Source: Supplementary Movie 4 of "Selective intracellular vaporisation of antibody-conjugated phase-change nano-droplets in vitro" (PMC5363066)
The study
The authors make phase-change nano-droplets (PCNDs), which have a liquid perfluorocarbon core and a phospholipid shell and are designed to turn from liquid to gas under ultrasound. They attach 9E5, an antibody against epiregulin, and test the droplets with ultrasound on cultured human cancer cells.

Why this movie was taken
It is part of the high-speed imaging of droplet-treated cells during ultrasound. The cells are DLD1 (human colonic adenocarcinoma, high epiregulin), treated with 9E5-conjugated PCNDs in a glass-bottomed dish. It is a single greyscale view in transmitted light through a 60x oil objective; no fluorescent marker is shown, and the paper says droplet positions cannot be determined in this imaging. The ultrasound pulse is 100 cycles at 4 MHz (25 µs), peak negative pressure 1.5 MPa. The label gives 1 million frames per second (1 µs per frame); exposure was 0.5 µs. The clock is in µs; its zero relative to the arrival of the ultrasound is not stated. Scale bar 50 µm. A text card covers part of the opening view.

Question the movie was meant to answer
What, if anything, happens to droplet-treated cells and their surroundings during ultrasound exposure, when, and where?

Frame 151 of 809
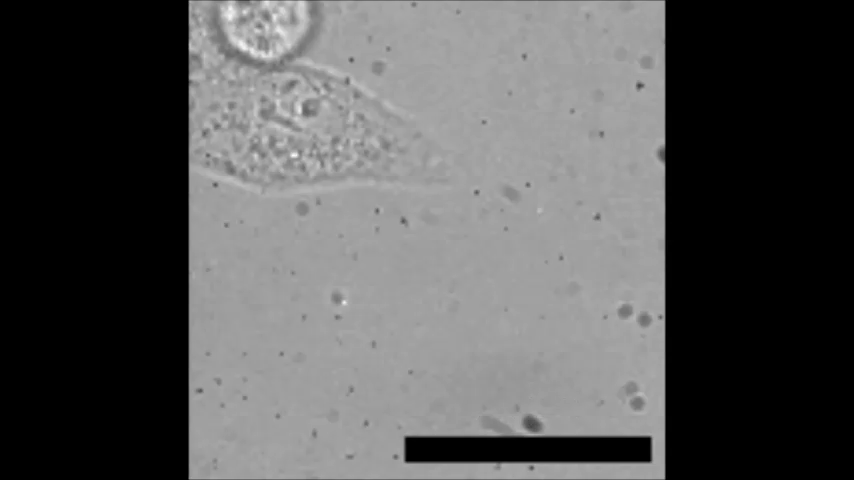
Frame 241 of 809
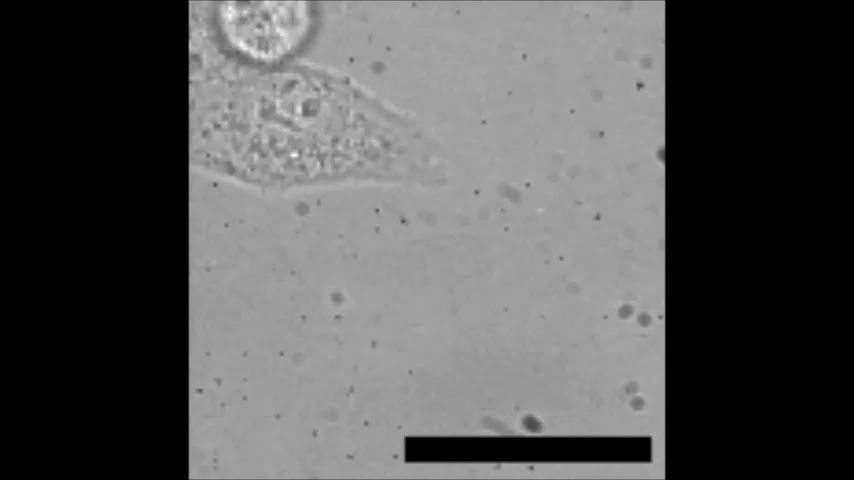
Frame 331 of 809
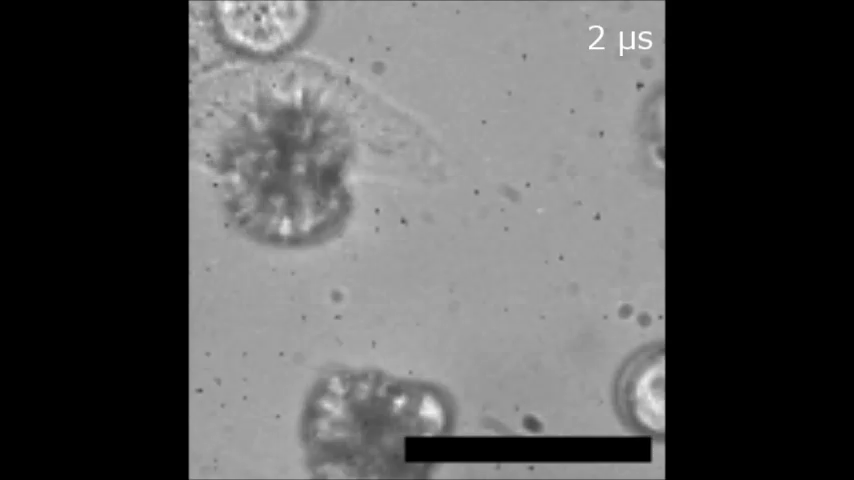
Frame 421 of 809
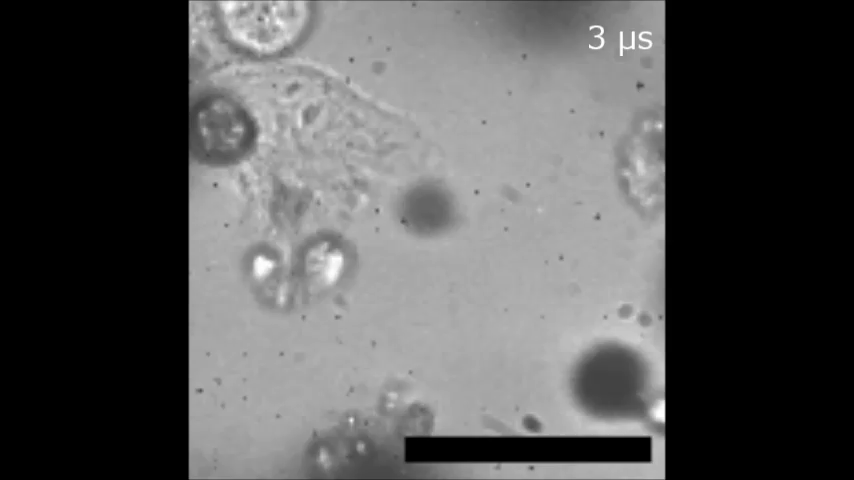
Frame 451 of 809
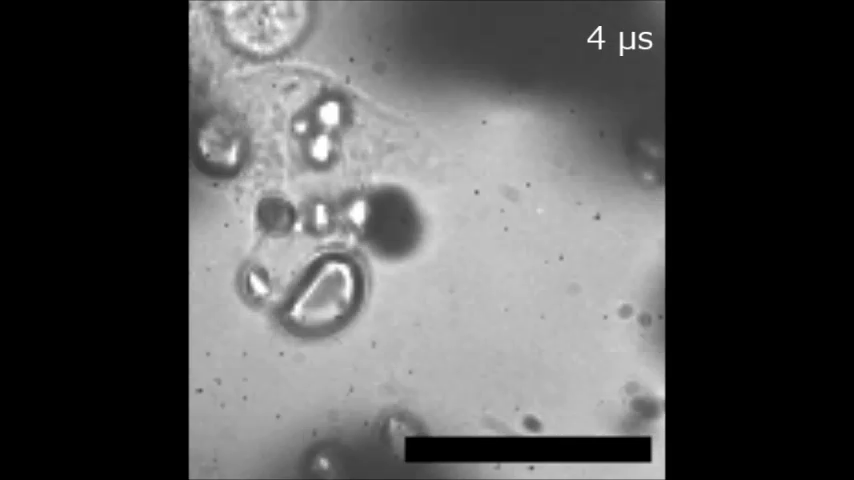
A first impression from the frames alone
Nuclear displacement at 1 µs looks too large for the visible bubble, hinting at an earlier unseen expansion or confined growth. At 1 µs the spot is only 2–4 µm across, yet the nucleolus, roughly 9 µm away, has already moved about 0.5 µm from it (Note 3). For incompressible flow around a free sphere, displacement is about R³/3r². A 1.5–2 µm radius at this distance gives only about 0.01–0.03 µm. Growth squeezed into a thin sheet between glass and cell (about R²/2r) gives 0.1–0.2 µm. So the bubble may be larger than its bright centre, growth may be nearly two-dimensional, or the bubble may have expanded and shrunk in the unseen gap between exposures. Cell interior may therefore be strained before large bubbles are seen. The shift is only about two movie pixels.

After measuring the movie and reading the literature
Whole cell slides sideways; nucleolus is not singled out
When the first bubble appears in this one cancer cell, the nucleolus does shift by about half a micrometre, but most of that is a sideways shift shared by the whole cell and its neighbour, and the small part pointing away from the bubble is about what a bubble of the visible size should cause.

What cannot be tested comes first. This is one event in one movie. No other movie catches a first bubble, there is no ultrasound control without bubbles, and nothing in view is known to be fixed to the glass.

The first reader saw the nucleolus move about 0.5 µm away from a small bubble and inferred a hidden larger expansion or flat growth. The shift is real: 0.52 µm between 0 and 1 µs, by a method that recovers known shifts. But the nucleolus is not special. Of 311 clean windows over the cell and its rounded neighbour, 297 move up by more than one pixel. Left and right of the bubble the motion is also up, and the neighbour matches. A fit gives a shared shift of 0.40-0.41 µm plus a radial part of 0.097 µm at 9 µm (0.074-0.127).

That radial part needs a sphere of about 2.9 µm radius or a flat bubble of 1.3 µm. The spot has a bright core of about 2 µm and a dark ring at 3.3 µm. No hidden expansion is needed for the nucleolus.

Some measurements go against a simple picture. Under the spot only seven clean windows exist; five move up, by less than elsewhere. Relative to the shared shift they go outward by 0.33 µm, more than the fit predicts, and the rim there hardly moves. Either the margin is held by the glass or the bubble pushes harder on that side. Above the spot only 122 of 193 windows show an outward remainder. Flat and spherical growth fit equally.

The cause of the shared shift is untested. One unseen bubble would have to be remote and very large: 35 µm radius at 184 µm. Motion of the fluid or dish with the pulse is more likely. A smaller upward step of 0.10 µm occurs at 0 µs, before visible bubbles. Movie 3 shows an upward step at its own 0 µs too, but its cell already wanders over 0.1 µm. Dark specks cannot separate cell from dish motion: 19 of 19 mapped specks recur around another cell, so they are dust in the optics.

Figure 3 shows this cell at 1 µs; the passages read measure no displacement. The nearest opened paper, PMC10565720, maps strain beside external microbubbles.

Verdict: the claimed excess is an artefact of reading shared motion as radial, 88% likely.

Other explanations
1. Hidden expansion and shrinkage of this bubble (reader): spot-only fit is far worse (cost 244 against 35), and the nucleolus-side remainder fits the visible size; the gap between 0.5 µs exposures and the lower-margin residual keep it alive. 5%.
2. Near-planar growth: 1/r and 1/r² fit equally (0.210 and 0.208 px). Geometry undecided, 30%; it does not rescue the excess.
3. Refraction by the bubble: may add to the 0.1 µm radial part (10%); unlikely to move the rounded neighbour equally (<2%).
4. Camera or compression jitter: dust stays within about 0.1 px on the median in M4 and M3. <2% for the main shift. One M4 dust median at 4 µs reads (0.41,-0.62) px, under heavy bubble shadow; not used.
5. Single nearby unseen bubble (within about 80 µm): disfavoured, cost at least 53 against 35. 4%.
6. Ordinary sample vibration: Movie 3's intact cell wanders over about 0.1 µm before 0 µs, so vibration may explain the pre-bubble 0.10 µm step; 0.43 µm in 1 µs is beyond any pre-bubble step measured. 30% for the small step, 5% for the main one.

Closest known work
PMC10565720 (opened, passages): digital image correlation of single-cell strain beside oscillating microbubbles at 5 Mfps, and it reports no oscillatory deformation in bubble-free controls. Same: cell displacement near a bubble on microsecond scales. Differs: external microbubbles; 1 MHz device; no shared shift described in the passages read. Left as new here: only the untested shared shift of two cells, not the claimed excess. PMC7605868 (abstract only): microbubble radiation force deforms hydrogel, ms pulses. PMC5260003 (abstract only): phase-change agent sonoporation.

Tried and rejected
Radial-only models: rejected. Specks as a glass reference: rejected (first matching attempt failed because its offset range was too narrow). Source at the visible lower spot and single nearby sources: poor fits. 1D edge profiles: noisy, jumps up to 14 px at x440, used only as a caution. Neighbour after 1 µs: about -9 px at 2 µs, correlation falling, large bubbles visible. My first report said Movie 3's jitter equalled the pre-bubble step; with the same method its 0 µs step is -0.159 µm and earlier steps at most 0.059 µm, so that statement is corrected. My claim that material below the spot moves towards it is narrowed to 5 of 7 clean windows. Lesser motion of the tip and margin was read as sliding over glass; this is unproven.

